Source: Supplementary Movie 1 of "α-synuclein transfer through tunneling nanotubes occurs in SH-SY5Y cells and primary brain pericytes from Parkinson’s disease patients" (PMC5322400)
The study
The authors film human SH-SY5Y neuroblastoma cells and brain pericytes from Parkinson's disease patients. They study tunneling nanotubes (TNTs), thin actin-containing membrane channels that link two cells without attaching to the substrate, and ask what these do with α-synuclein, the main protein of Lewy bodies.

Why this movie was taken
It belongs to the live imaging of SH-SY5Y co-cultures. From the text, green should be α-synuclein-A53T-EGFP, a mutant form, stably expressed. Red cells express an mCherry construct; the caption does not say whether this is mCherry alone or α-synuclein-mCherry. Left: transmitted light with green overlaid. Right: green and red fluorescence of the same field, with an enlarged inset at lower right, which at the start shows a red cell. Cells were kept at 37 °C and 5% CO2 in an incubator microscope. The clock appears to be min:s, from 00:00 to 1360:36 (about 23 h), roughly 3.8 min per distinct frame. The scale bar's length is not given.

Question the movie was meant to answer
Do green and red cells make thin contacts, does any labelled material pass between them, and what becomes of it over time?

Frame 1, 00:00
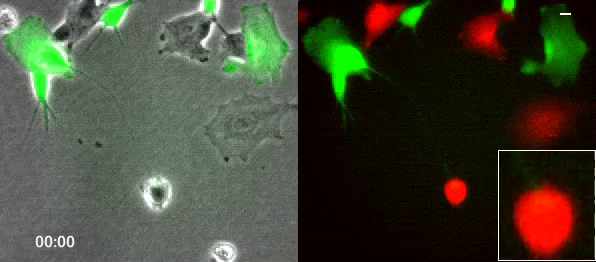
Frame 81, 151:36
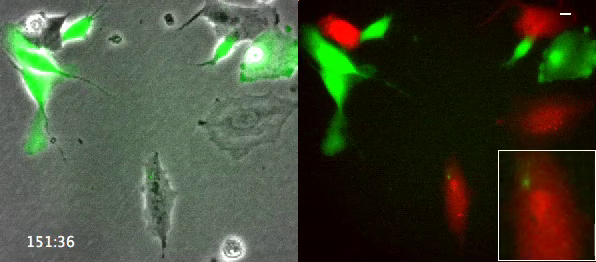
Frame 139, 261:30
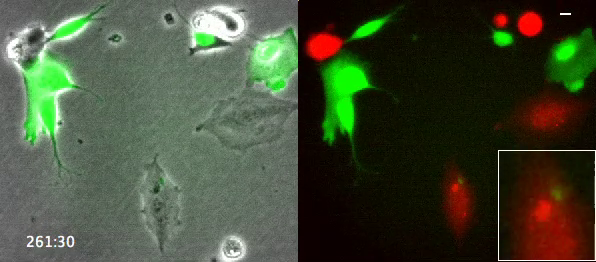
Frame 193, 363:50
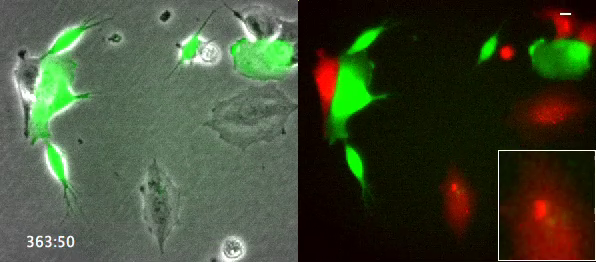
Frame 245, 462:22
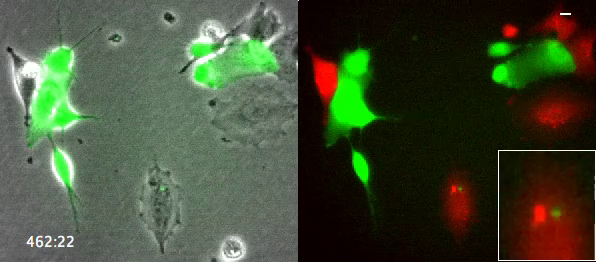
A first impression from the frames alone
The recipient may take in a severed end of a donor thread rather than receive a flow through an open channel. Seen: an EGFP strand runs into the recipient early on, then shortens into it while the donor's thread draws back. By my earlier estimate, EGFP in the cell rises by about half while cell plus strand stays roughly constant. Inference: a piece of donor process breaks off and is drawn in or engulfed, carrying α-synuclein-A53T-EGFP in one packet. This differs from sustained TNT transport and would explain a single deposit with no resupply. Only about six distinct time points cover it, the strand is faint, and some EGFP was in or on the cell before filming.

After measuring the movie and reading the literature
Broken thread may leave its end behind
In one filmed contact between two human nerve-like cells, a thin thread draws back and the green α-synuclein left with the recipient is about what was already at that end when filming began, which fits a left-behind end piece better than a continuing flow, although neither the break nor any swallowing was seen.

Untested first: this movie has no membrane or actin label, no depth and no frames before time zero, so severing, a membrane wrapping and engulfment cannot be shown. What follows concerns one event in one cell.

The observation holds. An EGFP strand enters a rounded red cell from the side of a distant green donor. At frame 1 about 35-40% of the local EGFP lies outside the red outline; by frames 15-21 almost none does, although the strand lengthens again at frames 9-11. EGFP within the outline rises 1.27-1.42-fold in the main panel. The local total is flat in the inset and rises 11-19% at most thresholds, 31% at the strictest, against similar scatter. When the same cell later rounds and saturates without cargo, green reads only slightly low, so red saturation does not make the result.

On the donor side the thread shortens while its signal rises and gathers near the donor, as a recoiling stump would. No EGFP is detected in the middle of the gap, even at the start, but a faint link nearer the recipient is not excluded. Diffuse green in the recipient does not rise.

The best reading is that the thread parted and its loaded end stayed with the recipient. The main weakness is that about 60% or more of the cargo was already there, so delivery through an open tube before filming, followed by breakage, remains the chief rival. I first read the spot as lingering at the cell edge; that was an outline effect. Phase places it within the cell's footprint by about 57 min, above or inside it.

Movie 2 gives one similar event with mCherry: a spot stays on the neighbour as the thread fades. Its brightness dips and recovers, so it supports deposition but not a constant packet.

The source paper reports retraction and three particles for this movie, breakage leaving a particle elsewhere, actin wrapped in membrane in pericytes, and that most SH-SY5Y nanotubes leave no visible transfer. It also shows open tubes. It lacks the EGFP budget and the explicit left-behind-end reading. Excision of protrusion tips bound to a recipient is reviewed elsewhere. This is a new case of a known kind and of modest interest: a particle left after retraction is not by itself evidence of flow. Donor membrane label with fast confocal stacks, begun before contact, would decide.

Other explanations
1. Open TNT that delivered puncta before filming, then broke (0.22). For: most EGFP was already at the cell at frame 1; some SH-SY5Y TNTs pass dye and 10 kDa dextran. Against: within frames 1-23 no puncta cross the gap, no diffuse rise, no clear net gain. Not excluded before frame 1.
2. Unrelated particle, debris or secreted material lying in line with the thread (0.06). For: no EGFP detected in the gap. Against: the strand lies on the donor thread's path and the two ends draw apart.
3. Mostly optical or mask effect: cell spreading, focus, moving outline (0.07). For: the outline moves and spots sharpen; with a fixed line at y=172 only 554 units of signal leave the upper strip. Against: the strand lies outside the red cell and disappears; red saturation costs only about 0-3 counts; neighbouring red cell negative.
4. Sustained flow during frames 1-23 (0.03): no EGFP thread across the gap and no clear net gain; a 10-20% inflow would be hidden by the scatter.

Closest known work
Nearest: PMC5322400 (source, opened). Same event, breakage and residual particle, and actin with membrane transferred. Left as new: the EGFP budget for this one event and the explicit left-behind-end reading.
PMC11257967 (opened at passages): review stating a protrusion tip can bind the recipient and then be excised to form a vesicle, pulling force being one cause. Same kind of mechanism, other cargo and cells.
PMC10764289 (opened at passages): cytoneme cargo deposited as vesicles and endocytosed; signalling proteins.
PMC5485076 (opened by keyword, no match; abstract): TNTs pass membrane and an eat-me tag from apoptotic to viable PC12 cells.
PMC10195781, PMC6450976 (opened at passages): α-synuclein transfer by TNT; no severed-end account in the passages returned.
PMC12491826 (abstract only): airineme tip vesicles delivered to target cells.

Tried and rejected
My first reading that the spot sat at the cell edge until 311 min: rejected, since it depended on the half-maximum outline; phase shows it within the footprint by frame 31.
Faint thread across the gap: no EGFP at 86-96 px, undecided at 94-104 px; phase test uninformative even on the visible thread; wide-band null at -42 px crossed bright cells and was discarded.
Constant total: fails at threshold 10 (1.31-fold).
Red saturation hiding green: tested on the same cell when it rounds again, about 0-3 counts, too small to explain the result.
Movie 2 spot after frame 611 runs against the crop edge and was not used. Searches for severed TNT ends carrying α-synuclein found no direct statement.

